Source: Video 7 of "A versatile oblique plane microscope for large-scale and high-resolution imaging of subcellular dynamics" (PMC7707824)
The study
The authors build a single-objective light-sheet microscope (oblique plane microscope), measure its performance, and try it on many kinds of living and fixed samples.

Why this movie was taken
It shows that the microscope can image cells in 3D inside a PDMS microfluidic device, which conventional two-objective light-sheet microscopes cannot easily do. The cells are human metastatic melanoma cells, 1205Lu (the caption prints 1250Lu). Green is eGFP-alpha-tubulin, tagged at the endogenous gene with CRISPR, marking microtubules; magenta is 3XNLS-mScarlet-I, a nucleus-targeted red fluorescent protein. The channels are about 4 µm tall and contain large and small round posts, with gaps of 2.5 µm between large posts and 2 µm between small ones. The large panel appears to be the view from above and the thin top strip a side (axial) view; the caption does not describe the layout. One volume about every 29.88 s; the printed clock runs from 0 to 1464.12 s (about 24 min). Scale bar 10 µm.

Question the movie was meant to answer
How do cell shape, microtubules and the nucleus behave over time in cells confined among the posts?

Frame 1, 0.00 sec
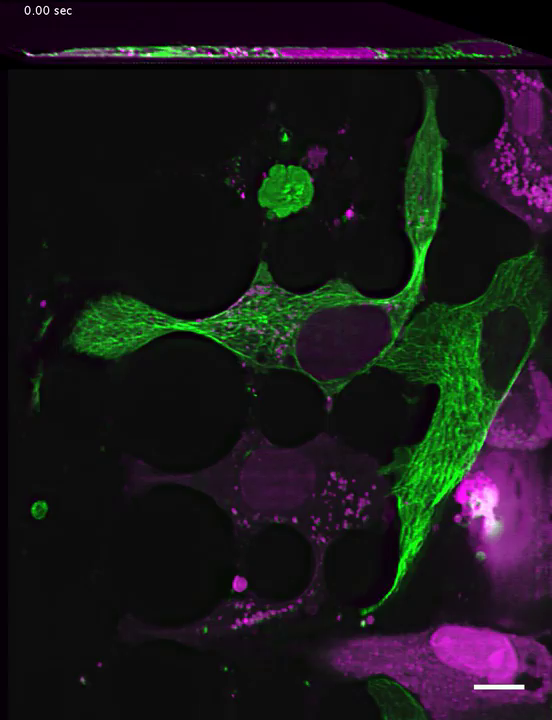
These 1205Lu melanoma cells must fit between the floor and roof of a channel about 4 µm tall, and squeeze sideways through post gaps of 2-2.5 µm. A migrating cell normally pushes out protrusions with actin and contracts with myosin, neither labelled here. Microtubules carry cargo, help hold polarity and support long extensions. The nucleus, the largest and stiffest organelle, usually limits passage: in other microchannels, breast cancer cells sent cytoplasm into channels of any width, but nuclei were held back below about 7 × 5 µm [PMC4567073]. The movie asks how these parts behave under confinement.

The cells are already spread and flattened, as the thin side view shows. The central cell branches into several spaces at once: its microtubules converge into tight bundles where the posts pinch it, to about 2 µm at the narrowest neck, then splay out in the swellings beyond. Its nucleus, only weakly positive for 3XNLS-mScarlet-I, lies in the wider body between these gaps; one frame cannot tell whether it crossed one of them earlier. The neighbouring cell has aligned its microtubules along its length into a thin tip curving past a post, perhaps a trailing tail; one frame cannot give direction.

Labelling differs between cells. Some show mostly mScarlet, in cytoplasm as well as nucleus, possibly from overexpression or leakage through a damaged nuclear envelope. The mScarlet-channel puncta, which in the central cell nearly all lie between nucleus and neck, are probably lysosomes or related vesicles. The isolated, lobed, tubulin-bright body may be a rounded cell or a fragment.

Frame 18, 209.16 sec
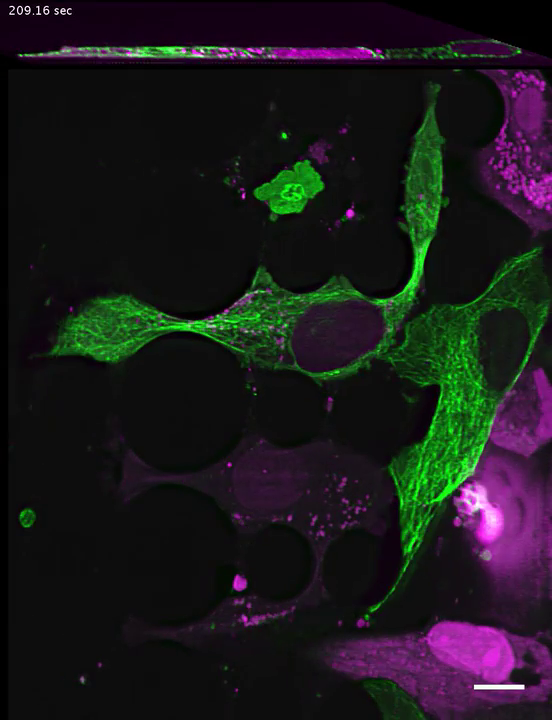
The central cell is redistributing itself between its arms. Beyond the pinch between two large posts, its far arm advances a few micrometres into open space, with microtubules fanning toward the new edge and the bundle through the neck kept intact. Meanwhile the opposite arm's tip pulls back slightly and small blebs dot its sides, and the short spur beneath the nucleus withdraws from between the small posts. Losing side branches while one arm grows probably reflects competition for a leading edge, with actomyosin contraction behind it. The nucleus shifts about 1 µm at most toward the growing arm and stays on its side of the gap.

The neighbour's lower end thins into a thread whose tip barely moves, while the broad body above it narrows and draws back. This supports a trailing, still-adherent tail.

The isolated lobed body extends and withdraws lobes from one volume to the next, so it is actively blebbing. That favours a contractile rounded cell or large live fragment over inert debris, though early apoptosis remains possible.

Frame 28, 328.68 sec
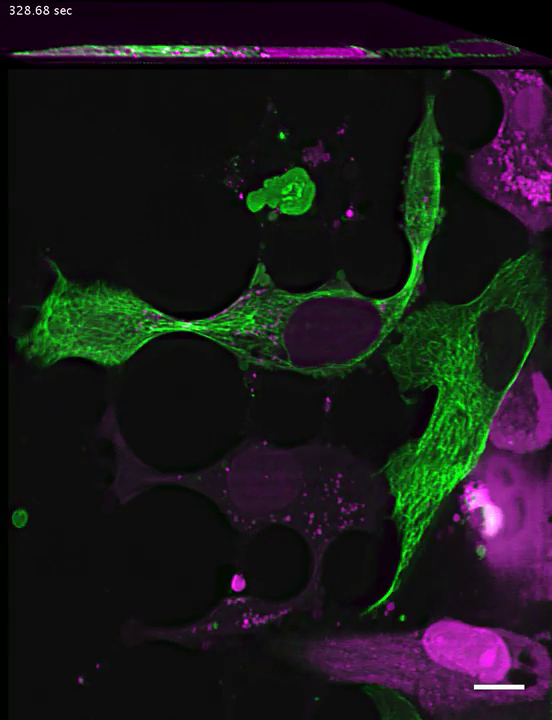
The central cell is committing to its far arm, whose front advances about 5-6 µm and widens into a fan, still gaining ground at 328 s. Microtubules extend almost to the new edge, probably following actin-driven protrusion and supplying it with membrane and adhesion cargo. The front has turned concave between two horns, with microtubules curving along its rim. Another post there, or simply faster protrusion at the corners, could shape it; it is also near the edge of the imaged volume.

Organelles now cross the gap ahead of the nucleus. The mScarlet-channel puncta, nearly all behind the neck before, file through it and begin collecting at the base of the fan, where their number rises from about 3 to more than 10. They are probably carried along the microtubule bundle or swept forward with the cytoplasm; single-vesicle transport cannot be followed at 30 s intervals.

The opposite arm thins and its tip pulls back about 2 µm, supporting its role as the rear. The nucleus follows by only about 1 µm, staying behind the neck. So the front and small organelles outrun the nucleus, while the microtubule bundle through the neck persists.

The dim mScarlet-positive cell below spreads its own thin arm along a large post after passing a gap, its nucleus also left behind. The neighbour's tail tip stays nearly fixed, and the isolated body keeps blebbing.

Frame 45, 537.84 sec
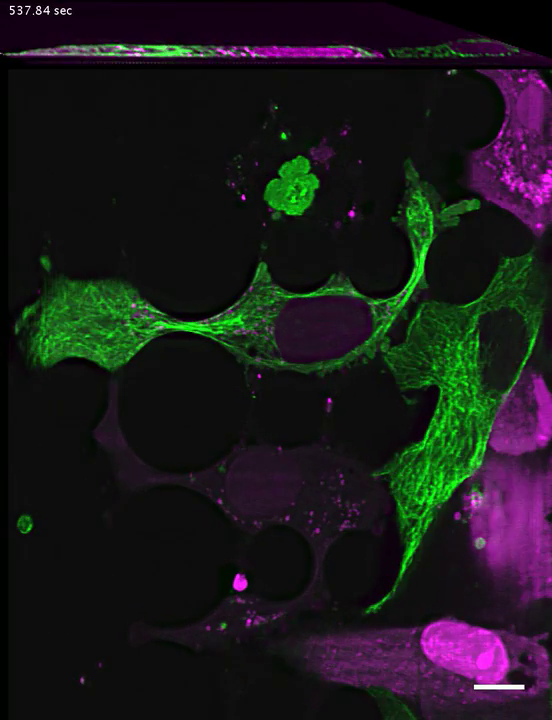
The central cell is now pulling in its rear. The arm opposite the leading fan shortens by about 13 µm, creeping back until about 420 s and then retracting at roughly 5-6 µm/min. That switch from slow to fast suggests the tip lost most of its adhesion, letting stored tension and actomyosin contraction reel it in. A very faint strand carrying a bright dot remains along the abandoned track, probably a retraction fibre. As the arm's swelling shrinks, its once-parallel microtubules become crowded and bent, so they are probably being compressed or buckled, while the bundle in its stalk stays intact.

Blebbing grows along this arm and the cell body. By 537 s a finger about 8 µm long juts from the shrinking arm, with smooth tubulin signal and no clear filaments. It is probably a bleb driven by contractile pressure and filled with soluble tubulin.

The nucleus moves about 2 µm toward the front, still behind the neck, while more mScarlet-channel puncta pass through and cluster just beyond it. The front gains little, but its upper horn withdraws and the concavity largely fills, making a post there less likely. The neighbour's tail tip remains anchored.

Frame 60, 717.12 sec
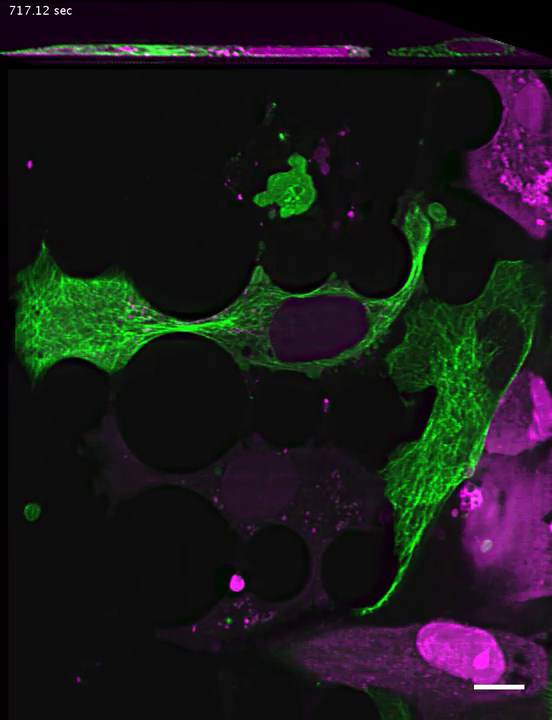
The central cell keeps drawing in its rear while its front broadens and its nucleus stalls. The rear tip shortens by another 6 µm or so, mostly before about 660 s, so retraction is slowing, probably as tension relaxes. The long tubulin-filled finger collapses to a short rounded lobe, and blebs thin out along the body. Its reversal supports a bleb, and their decline suggests that contractile pressure is easing.

At the front, microtubules extend into both corners and many turn parallel to the edge, as the fan spreads sideways. Small round tubulin-free spaces appear there, possibly macropinosomes. The fan now meets the imaged border, so forward advance cannot be measured. After allowing for slight drift, the nucleus moves no more than about 0.5 µm, so pulling in the rear has not driven it into the neck.

The dim mScarlet-positive cell repeats the pattern: one arm fans out beyond its gap while its lower arm withdraws by about 5 µm. The neighbour's tail stays anchored and the isolated body keeps blebbing.

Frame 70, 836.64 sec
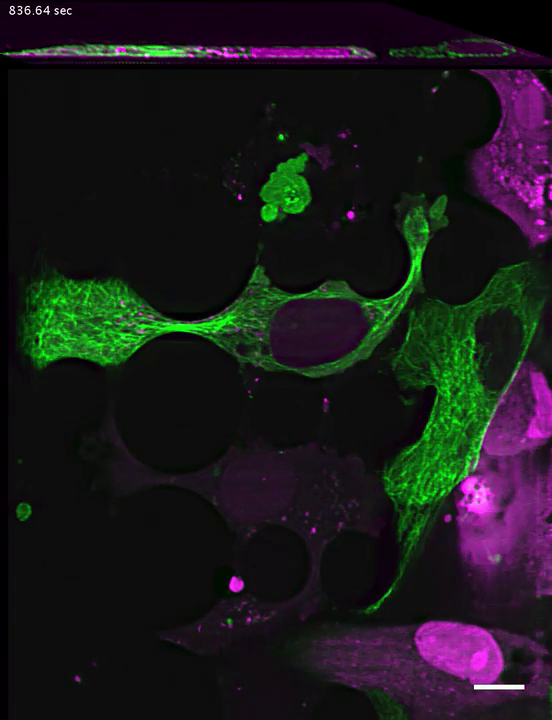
The central cell's leading fan stops expanding and trims itself. Its upper horn shrinks over the two minutes, losing about 5-6 µm, the lower corner shortens, and its edge draws back perhaps 1-2 µm. Microtubules still fill the fan, so the edge has probably lost actin protrusion or adhesion without its microtubule array collapsing. The rear tip, nucleus and neck bundle barely move, so traction and contraction look roughly balanced for now.

The neighbour changes most. Its microtubules crowd into a rounded lower body ending at an almost straight boundary, while the tail beneath it thins and loses nearly half of its tubulin signal. The tail tip nevertheless stays where it has been, within about 1 µm, and a dim, smooth process becomes visible beside the fading bundle. Its upper corner also recedes. The tail is probably losing microtubules while its membrane and adhesion remain; thinning or tilting of the tail out of the imaged plane could add to the dimming.

Beside it, a bright, vacuole-riddled mScarlet structure swells from about 5 to 7 µm, possibly a bleb or a stressed cell's vacuolated cytoplasm. The isolated body keeps blebbing.

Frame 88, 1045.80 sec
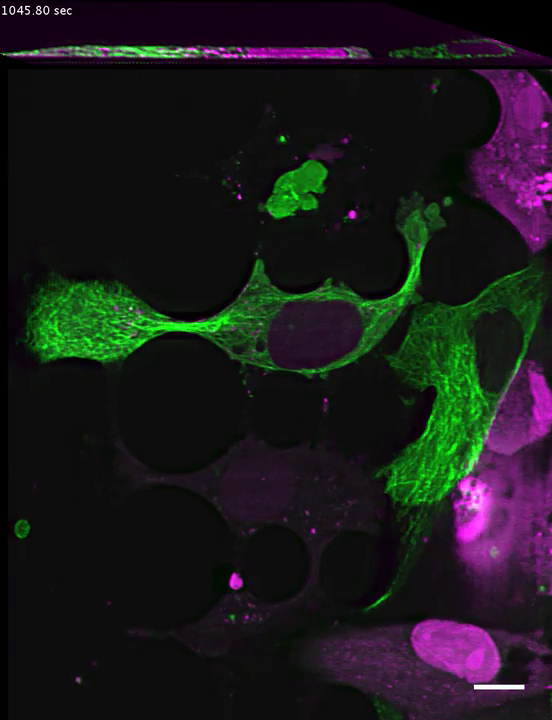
The central cell has stalled: its front retreats slightly and its nucleus has not entered the neck. The leading fan rounds off, losing its corners and roughly 2 µm of width, and its edge draws back by up to about 3 µm by 1016 s before partly recovering, while its microtubules stay dense and curve inside the new outline. This fits weakening edge protrusion or adhesion without loss of the microtubule array. The neck bundle persists, the rear barely shortens, and the nucleus shifts at most about 1 µm forward. The mScarlet-channel puncta stay clustered beyond the neck.

The neighbour's tail loses most of its microtubules along the shaft by about 900 s, down to sparse wisps in a dim process, yet its brighter tip holds position. Microtubule loss in the shaft is therefore not enough to release the tail within these minutes. Meanwhile the upper lobe facing the central cell keeps its reach to within about 1 µm as brighter microtubules splay into it and sometimes into a fine point at its corner, so this side is probably being explored or stabilised.

The vacuolated mScarlet structure brightens and elongates from about 8 to 12 µm into a crescent. That makes a simple bleb less likely and stressed, reorganising cytoplasm more plausible.

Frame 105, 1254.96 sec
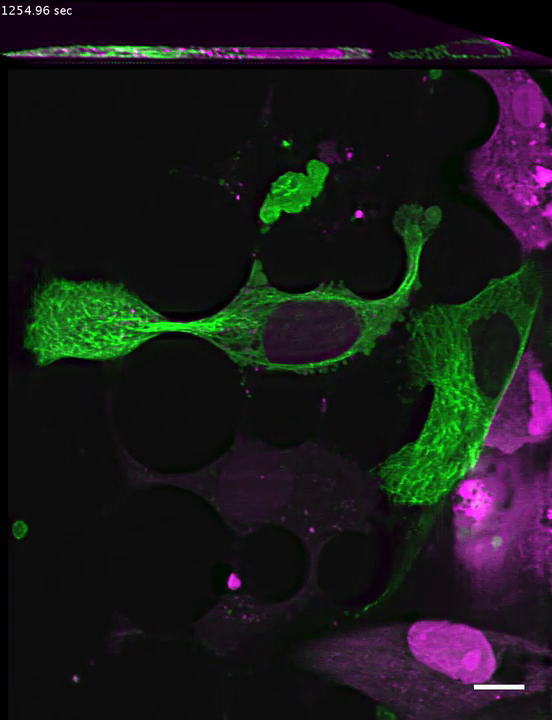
The central cell stays stalled but starts blebbing again, while its neighbour gives up a lobe it had long maintained. After allowing for drift, the central cell's nucleus and leading fan hardly move and the neck bundle persists. Its rear tip shortens by roughly another 2 µm. Small blebs return along the rear side of the body from about 1135 s and stud it densely by 1255 s, so contractile pressure, or weakening of the membrane-cortex attachment, has probably risen again without pushing the nucleus into the gap.

The neighbour gradually withdraws about 4 µm of the lobe facing the central cell, which had kept nearly the same reach until now. Its tail loses most remaining microtubules and the bright tip dims to scattered dots, yet the thin process still reaches its old site. Its residual attachment therefore probably depends on membrane, actin and adhesions.

The vacuolated mScarlet crescent rounds up to about 8 µm. This reversal puts a large dynamic bleb back among the possibilities. The isolated body keeps blebbing.

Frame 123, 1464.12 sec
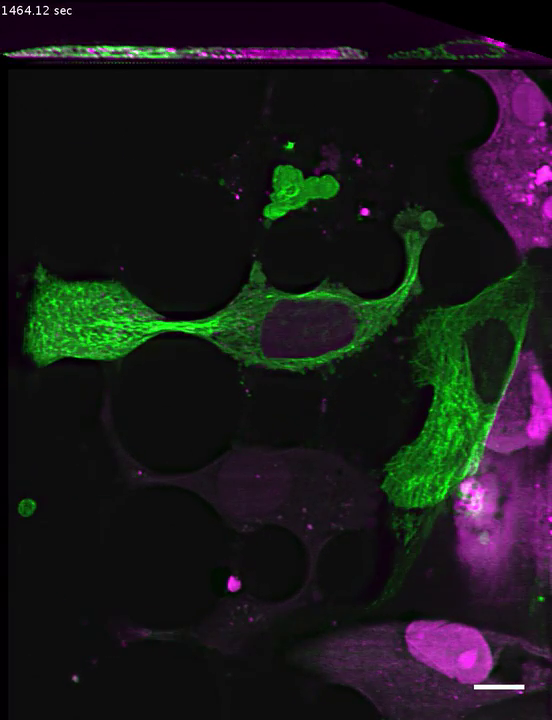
The central cell ends the movie still stalled: its nucleus, after allowing for drift, stays behind the neck while microtubules continue to bridge the gap. The leading fan re-extends its upper corner by about 3 µm in the last minute without advancing overall, so the front remains locally active. Blebs along the rear side become smaller, suggesting that pressure has eased or the cortex has reattached. The rear tip hardly shortens but dims, with microtubules confined mostly to its stalk. Fine microtubules now cross the face of the nucleus, most clearly near 1375 s; they may have grown over it, or the imaged plane may lie nearer the cell surface.

The neighbour's lobe shrinks further, though its farthest point recedes by less than 1 µm. Its tail loses the remaining bright dots at the tip by about 1375 s, but the dim, smooth process still ends within about 2 µm of the old anchor site. That looks like loss of tubulin from a tail that is still in place, not detachment. A small microtubule-containing patch reappears at the tail's base.

The dim mScarlet-positive cell lengthens its thin arm along the large post, and its opposite arm pulls back and then reaches out again, although changing focus could contribute. The vacuolated structure shrinks and dims, and the isolated body keeps blebbing. Over these 24 minutes, confined arms and small organelles move through gaps far more readily than nuclei.

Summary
Confined melanoma cells extend microtubule-filled arms between posts, probably driven by unlabelled actin and myosin, while their nuclei lag. The central cell pushed its front beyond a post gap by about 6 µm by 300 s and about 12 µm by 600 s, when it met the imaged border, spreading into a fan with a microtubule bundle kept through the neck. Between about 200 and 480 s its mScarlet-channel puncta passed the neck and collected beyond it, ahead of the nucleus. Its opposite arm crept back, then retracted quickly after about 420 s and slowed by 660 s, losing over 20 µm. Blebs accompanied retraction, eased by 717-837 s and returned from about 1135 s, suggesting fluctuating contractile pressure or cortex attachment. After 717 s the front trimmed back, then only re-extended corners. The nucleus moved about 5-6 µm forward, mostly before 717 s, but ended well behind the neck.

The neighbour's tail lost most of its microtubules between about 720 and 900 s, and its last tip dots by 1375 s, yet a dim process stayed near the anchor site. Its lobe facing the central cell held its reach until about 1050 s, then withdrew 4-5 µm. The isolated body blebbed throughout.

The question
The movie answers this partly. Shape and microtubule behaviour are clear: comparing 0, 328.68 and 717.12 s shows the front advancing and the rear retracting, with microtubules bridging the neck throughout. The nucleus lags but is not shown to be blocked. At 1464.12 s its front edge still lies roughly 15 µm from the narrowest point, so I cannot say whether the gap resists it, though gaps this small impaired nuclei in other microchannels [PMC4567073]. It becomes somewhat more angular, but no nucleus is seen squeezing through a gap. Actin, myosin and adhesions are unlabelled, there is no unconfined control, and the front reaches the imaged border, so causes and full advance remain open.

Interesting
1. The neighbour's tail loses its microtubules yet stays in place for about ten more minutes (717.12 to 1464.12 s). Microtubule disassembly can release GEF-H1 and activate RhoA [PMC7399486], which might be expected to pull a tail free; here it did not do so in time. The persistence is fairly sure; how much of the dimming is true disassembly, and not thinning or focus, is less sure. Test by locally photo-inhibiting microtubules while imaging paxillin, a RhoA sensor and a membrane marker.

2. In the central cell, mScarlet-channel signal beyond the neck rises about tenfold by 600 s while it falls behind it. In breast cancer cells invading tight collagen, MT1-MMP endosomes also gather ahead of the nucleus [PMC6015082]. The relocation is sure; the puncta's identity and the transport mechanism are guesses. Test with LysoTracker and faster imaging, with and without dynein or kinesin inhibition. Fading of puncta in other cells could be bleaching, focus change or leakage.

3. Nuclei in the central, dim mScarlet-positive and lowest bright cells all shift about 3-6 µm toward the side where the fan grows, while the posts move about 1 µm. The neighbour's nucleus shifts only 1-2 µm and the upper bright cell's hardly at all, so a shared cue such as flow or a gradient is only a guess. Test by tracking nuclei against posts in many devices, with flow stopped or reversed.

